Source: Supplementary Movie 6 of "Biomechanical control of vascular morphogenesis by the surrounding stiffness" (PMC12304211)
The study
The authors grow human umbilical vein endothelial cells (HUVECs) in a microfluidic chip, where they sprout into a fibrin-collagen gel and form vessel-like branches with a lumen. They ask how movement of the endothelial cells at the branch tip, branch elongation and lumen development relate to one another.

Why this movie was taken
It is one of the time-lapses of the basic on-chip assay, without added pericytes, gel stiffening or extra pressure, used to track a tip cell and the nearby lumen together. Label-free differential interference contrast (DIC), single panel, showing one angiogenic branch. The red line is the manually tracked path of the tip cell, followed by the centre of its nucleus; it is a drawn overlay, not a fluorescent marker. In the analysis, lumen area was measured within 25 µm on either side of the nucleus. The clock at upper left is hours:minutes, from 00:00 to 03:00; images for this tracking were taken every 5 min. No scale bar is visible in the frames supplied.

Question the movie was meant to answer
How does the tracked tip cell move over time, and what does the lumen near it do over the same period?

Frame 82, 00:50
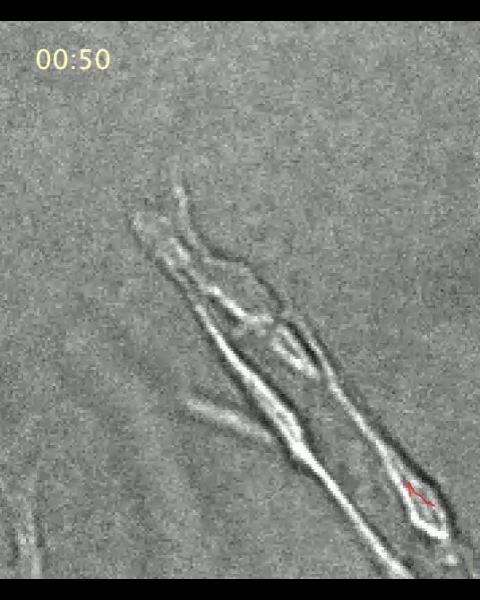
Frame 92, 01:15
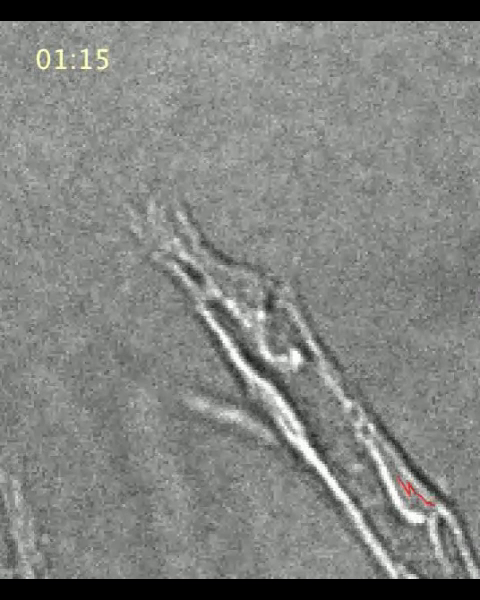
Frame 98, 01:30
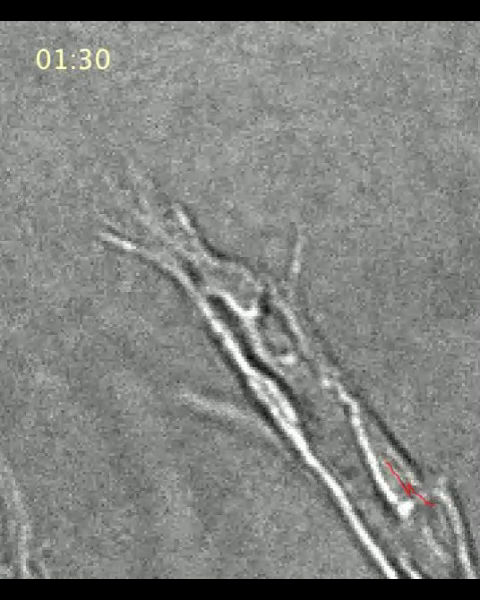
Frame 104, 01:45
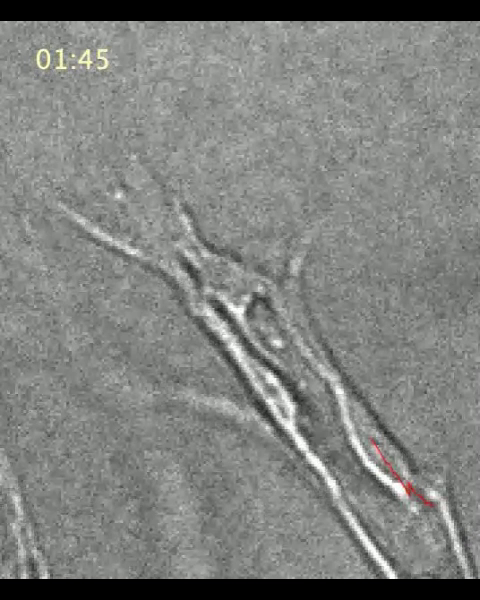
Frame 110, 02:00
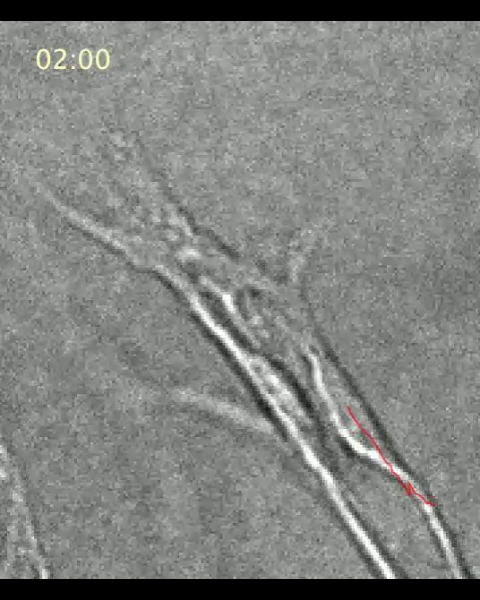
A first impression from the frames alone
Wall cells may overlap with a fixed polarity, the leading cell's rear on the luminal side and the next cell's edge on the gel side. Seen: the front cell's rear (about 00:45 to 01:25) juts into the cavity while thin wall runs past it on the gel side. The tracked cell's rear does the same at about 01:10 to 01:45, with the following profile lying outward, and again at 02:35 to 03:00, when the wall behind ends slightly outward of the blunt rear. The repetition is not explained by one chance gap. Inference: if cells are shingled this way, each could withdraw its rear over its follower's gel-side leading edge without opening the tube. Established: endothelial cells can move over one another while junctions hold (PMC6119192). The luminal and gel-side order seen here is my reading of DIC edges.

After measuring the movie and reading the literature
Ordered overlap of vessel-wall cells is not established
In one sprouting vessel, 1 of 3 cell boundaries examined showed a wall cell lying beside a thin outer sheet for about 50 minutes, while the other two looked like small steps with little or no overlap, so a fixed inside-outside order of cells is not shown.

The tests this idea needs, labelled membranes in z-stacks with luminal and basement-membrane markers and a leakage assay, cannot be run on single-plane DIC. What can be counted is this: 1 of 3 boundaries in one branch shows a clear, lasting double profile.

As an angiogenic branch lengthens, wall cells move along a tube that must stay closed. The first reader proposed ordered shingles: each cell's rear luminal, the follower's front on the gel side. I straightened the tracked wall through the movie; drift and brightness change are negligible.

The front cell fits the description. From 45 to 90 min its rear body stands off from a thin outer line, with a dark slit between, for 7-15 um, against 0-4 um earlier. The outer line joins the tracked cell's wall.

The tracked cell's rear fits poorly. At 45-65 min its edge curves smoothly to the wall. At 70-95 min a double profile of 6-13 um lies mostly behind the blunt end. From 115 to 150 min one line crosses the boundary, with 0-0.5 um doubled. At 155-175 min there is a break with at most 1-2 um of overlap. Against my reading, the wall behind lies 6-9 um outward at 85-105 min, a co-extent of 2-4 um is possible there, and 6.4 um is doubled at 105-110 min, partly where the red track crosses the edge. The left-wall boundary steps inward without overlap.

Mosaic-labelled cells in this assay reach 58-205 um ahead of the nucleus and 27-166 um behind (Supplementary Fig. 3b). The blunt 'rear' is only about 14-23 um behind the tracked point, so it is probably the thick nuclear region with an unseen tail. The same lengths make it expected that the tracked cell's front lies beside the front cell. Both are inference; neighbours on the tube's roof or floor, or a vacuole (the slit becomes a pocket), are not excluded.

Of five other movies opened, Movie 2 shows a similar gel-side sheet, Movies 5 and 7 do not, and Movies 3 and 4 cannot be scored.

The source passages, Fig. 1 and Supplementary Fig. 3 do not discuss overlap order. Overlapping lamellipodia at cell poles in sprouts are known, cells move over each other in vivo, and followers can enclose leader-follower junctions on both apical and basal sides. Only the luminal/gel-side order would be new, and it is untested. I accept one overlap-like boundary, not a fixed polarity.

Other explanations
A. True shingling with fixed order, front cell's rear luminal: about 0.12. For: the front boundary; inward step of the leading segment at all 3 boundaries; a gel-side sheet in Movie 2. Against: clear overlap at only 1 of 3 boundaries; 0-0.5 um at the tracked rear at 115-150 min; a thick cell bulging into the lumen would give the same inward step.
B. Projection of a body on the tube's roof or floor: about 0.15. For: one DIC plane. Against: sharp slit and outer line at 45-65 min look nearly in plane. Not excluded.
C. Vacuole, fold or lumen pocket within the front cell: about 0.12. For: oval dark-rimmed pocket at 70-105 min; vacuole-like structures near tips are described for Movie 3. Against: the outer line joins the follower's wall.
D. Drift, brightness change or duplicate frames: under 0.02.

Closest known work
Nearest: PMC5738342 (opened in passages). Arp2/3-driven junctional lamellipodia overlap the neighbouring cell and are about 3.5 times larger at cell poles, also at tip/stalk and stalk/stalk junctions in sprouts. Same: overlap at front-rear boundaries. Differs: no luminal or gel-side order in the passages read.
PMC6119192 (opened in passages): zebrafish endothelial cells move over each other by junction-based lamellipodia. Differs: anastomosis in vivo; no fixed order in the passages read.
PMC13404086 (opened in passages): leader-follower junctions are fully engulfed by followers with basal and apical lamellae. Follower on both sides, which argues against a one-sided rule, at a finer scale.
PMC8110786 (opened in passages): PACSIN2 at asymmetric leader-follower junctions in sprouting; molecular, no radial order in the passages read.
PMC8784505 (abstract only): cryptic lamellipodia in MDCK collective migration.
Left as possibly new: only the luminal/gel-side order, which is untested here.

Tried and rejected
Drift, brightness and duplicate-frame check. Straightened wall views of nearly all time points. Two-profile length: early frames and 115-150 min as negative, f84 as visible positive; it counts edges, so one thick body or the red track crossing an edge also scores, and it gave 3.4-5.4 um in the front window at 150-160 min, where no such boundary was identified. Left wall as third boundary. Repetition in time as independent evidence: rejected, because the later intervals concern one boundary. Not run: measured scoring in other movies; leakage.

